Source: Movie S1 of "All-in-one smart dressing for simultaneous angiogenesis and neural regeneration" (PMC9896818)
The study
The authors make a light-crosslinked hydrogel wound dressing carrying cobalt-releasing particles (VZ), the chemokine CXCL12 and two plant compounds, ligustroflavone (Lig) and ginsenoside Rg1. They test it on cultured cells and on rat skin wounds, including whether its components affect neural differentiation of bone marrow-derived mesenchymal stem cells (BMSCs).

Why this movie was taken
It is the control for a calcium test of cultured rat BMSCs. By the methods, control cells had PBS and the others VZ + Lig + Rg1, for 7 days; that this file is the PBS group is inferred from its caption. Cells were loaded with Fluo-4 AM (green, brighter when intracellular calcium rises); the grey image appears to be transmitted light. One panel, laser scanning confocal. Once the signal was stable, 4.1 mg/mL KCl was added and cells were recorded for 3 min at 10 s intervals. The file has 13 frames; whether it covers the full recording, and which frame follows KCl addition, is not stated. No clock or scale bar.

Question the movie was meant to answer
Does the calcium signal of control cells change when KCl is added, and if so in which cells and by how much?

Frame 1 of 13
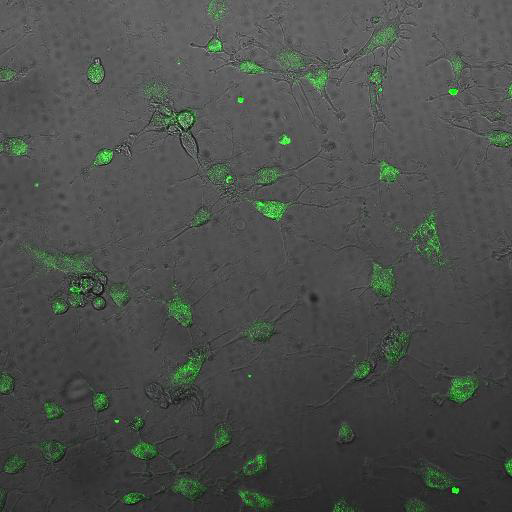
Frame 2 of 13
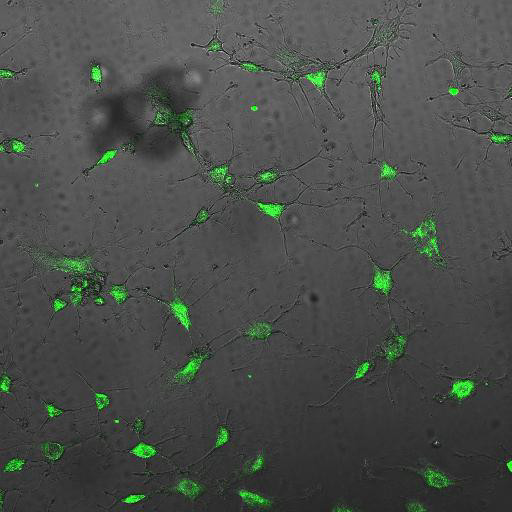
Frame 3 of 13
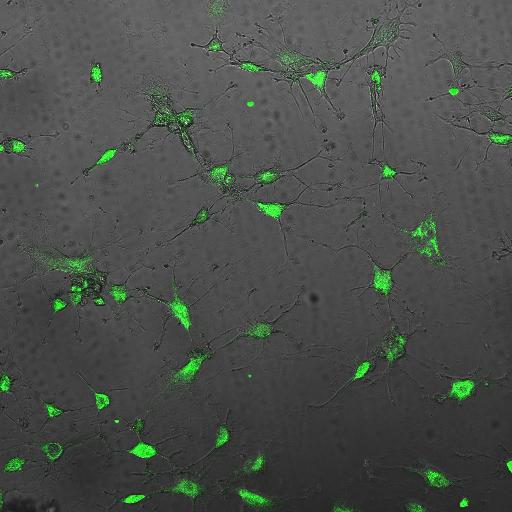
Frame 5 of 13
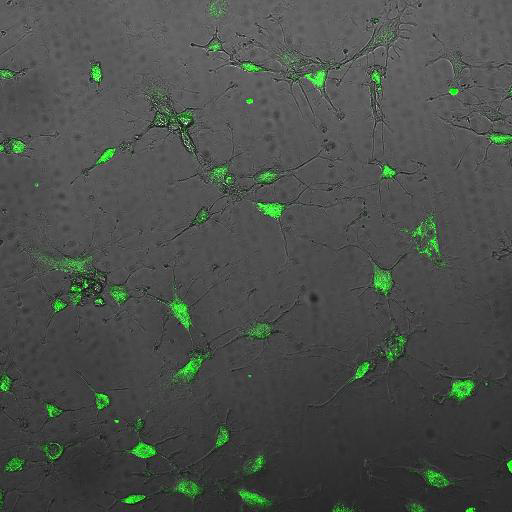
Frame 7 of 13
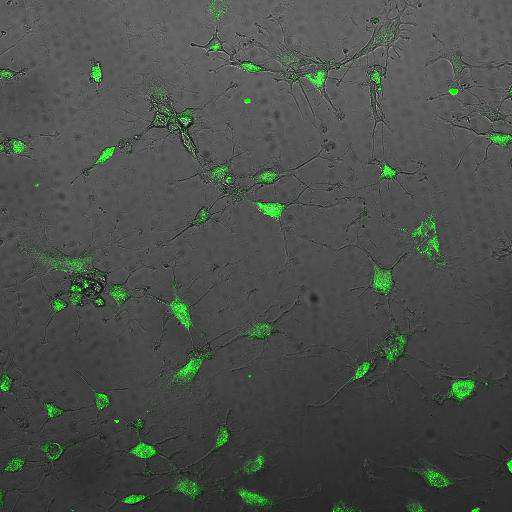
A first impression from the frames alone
PBS-control BMSCs give a near-universal, same-frame brightening together with abrupt body shrinkage. Seen: within one interval most bodies lose roughly a quarter of their lit area and brighten (37 of 48 measured by more than 20%), and the transmitted image shows the same contraction. Known: working L-type channels are reported in only about 15% of undifferentiated BMSCs, and added KCl of about 55 mM would be strongly hyperosmotic unless sodium was replaced. Inference: the presumed negative control reacts mainly through a general salt or volume effect, so brightening after KCl is not by itself a readout of neural differentiation. The background does not mention a volume response.

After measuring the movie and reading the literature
Most cells seem to shrink when potassium arrives
In one control and one treated movie, most stem cells' glowing outlines shrank by about a fifth (29 of 38 and 18 of 25 cells lost over a tenth) in the frame where they began to brighten, which fits a salt shock from added potassium chloride, though that cause was not tested.

No test of cause exists here: there is no mannitol, iso-osmotic potassium, blocker or volume-dye movie. And one check went against the finding. An outline taken only from transmitted light showed no significant contraction in either movie (12 of 38 control cells below 0.9, p=0.19); that measure is under-sensitive but not blind. The reader's statement that transmitted light shows the same contraction holds by eye for three clear examples among seven hand-picked cells, not across the field.

What is seen: between frames 1 and 2 of the control movie, green cell outlines contract to a median 0.80; 29 of 38 cells lose more than a tenth and 18 lose more than a fifth, against 1 and 0 of 25 in a pair of frames without an event. Simulated brightening does not shrink the measure and the field does not drift. Focus change is a live rival, since background texture shifts slightly.

Brightening is common, not near-universal. Over a fixed outline 22 of 38 cells rise by more than 20% at frame 2 and 25 at frame 3; 12 and 11 barely rise or dim.

In the single treated movie the contraction is similar, 0.79 in 18 of 25 cells, recovering to 0.96, while the relative fluorescence rise is about three times larger (1.06 versus 0.31).

The likeliest cause is osmotic. The Methods add 55 mM KCl and mention no sodium replacement. Elsewhere added solute shrinks cells and iso-osmolar KCl swells them. This is inference.

Is control brightening mainly a volume effect? Not shown. Depending on the volume model, 7 to 15 of 29 shrinking control cells need no calcium rise. But fixed-outline signal rises beyond the predicted 1.1-fold and is unrelated to contraction from cell to cell (p=0.53 control, p=0.90 treated). A calcium component is likely, through depolarisation or osmotically opened channels, as in corneal cells.

The paper plots the small control rise (Fig. 5g) and interprets the treated rise as electrophysiological. I found no mention of contraction or osmolarity in the passages searched or in the supplement. Its control panel is a different field from this movie, and these two movies differ about 3-fold rather than 6.28-fold, which averaging over fields might explain.

So this is a probable, ordinary volume response in one control and one treated field: a caution for KCl tests, not a new phenomenon. The treated-versus-control difference survives it. Iso-osmotic potassium versus mannitol, with calcein, would decide.

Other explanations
1. Focal-plane or mechanical change on pipetting (about 15%, raised after the negative transmitted test). For: background texture changes at the event in both movies; transmitted-only outlines do not shrink measurably; debris moves. Against: no lateral shift; some round bodies visibly collapse; a purely optical account needs about 3 px of blur, though a shift of the confocal slice was not modelled; S2 area recovers.
2. Calcium-triggered contraction after depolarisation (about 12%). For: same onset frame; S2 cells such as (197,305) and (266,252) held area at frame 3, then contracted and brightened together at frame 4. Against: equal contraction despite 0.31 versus 1.06 mean dF/F0 at 30 s; no per-cell relation to fixed-outline gain. Group test of late versus early cells inconclusive (p=0.31, 10 v 11).
3. Display or threshold artefact (<3%): simulations and the no-event pair reject it.
4. Dye or calcium redistribution within an unchanged outline: the half-max area could fall this way; the negative transmitted test leaves it open as a contributor.
5. Hyperosmotic opening of calcium-permeable channels: compatible with the leading account, precedent in corneal cells, not separable here.

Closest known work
Nearest opened: PMC3795350: added osmolyte shrinks dispersed tracheal epithelial cells; iso-osmolar KCl swells them. Same physics; different cells, no calcium-dye assay.
PMC10380586 (opened): about 450 mOsm mannitol shrinks corneal cells and raises calcium through TRPV1. Same pairing; different cells, not KCl.
PMC8187441 (opened): reports the objection that MSC neuron-like shape is cytoplasm retraction; induction media over hours, not KCl.
PMC2667250 (opened): rat MSCs, chemical induction, patch clamp; no KCl-dye test in passages read.
PMC4677319 (opened): high-K hMSC differentiation; no volume response in passages read.
PMC11945166 (opened): L-type currents in hBM-MSCs; the reader's '15%' not found in passages read.
PMC8649806 (not opened; search): osmotic volume dynamics.
Left as new: only that such contraction apparently accompanies a KCl/Fluo-4 test of BMSCs in two fields; none of the opened papers shows it. All 10 searches used.

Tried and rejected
Transmitted-only texture outline: negative in both movies, under-sensitive, reported as counter-evidence. Optical-flow divergence: no contraction, no positive control. Order of shrinkage and brightening in S2: inconclusive, p=0.31. Gain/threshold artefact: rejected. Lateral shift at frame 1: rejected. Debris inflating counts: 5 of 43 S1 and 1 of 26 S2 objects removed, result unchanged. Reader's 15% L-type figure: unverified.

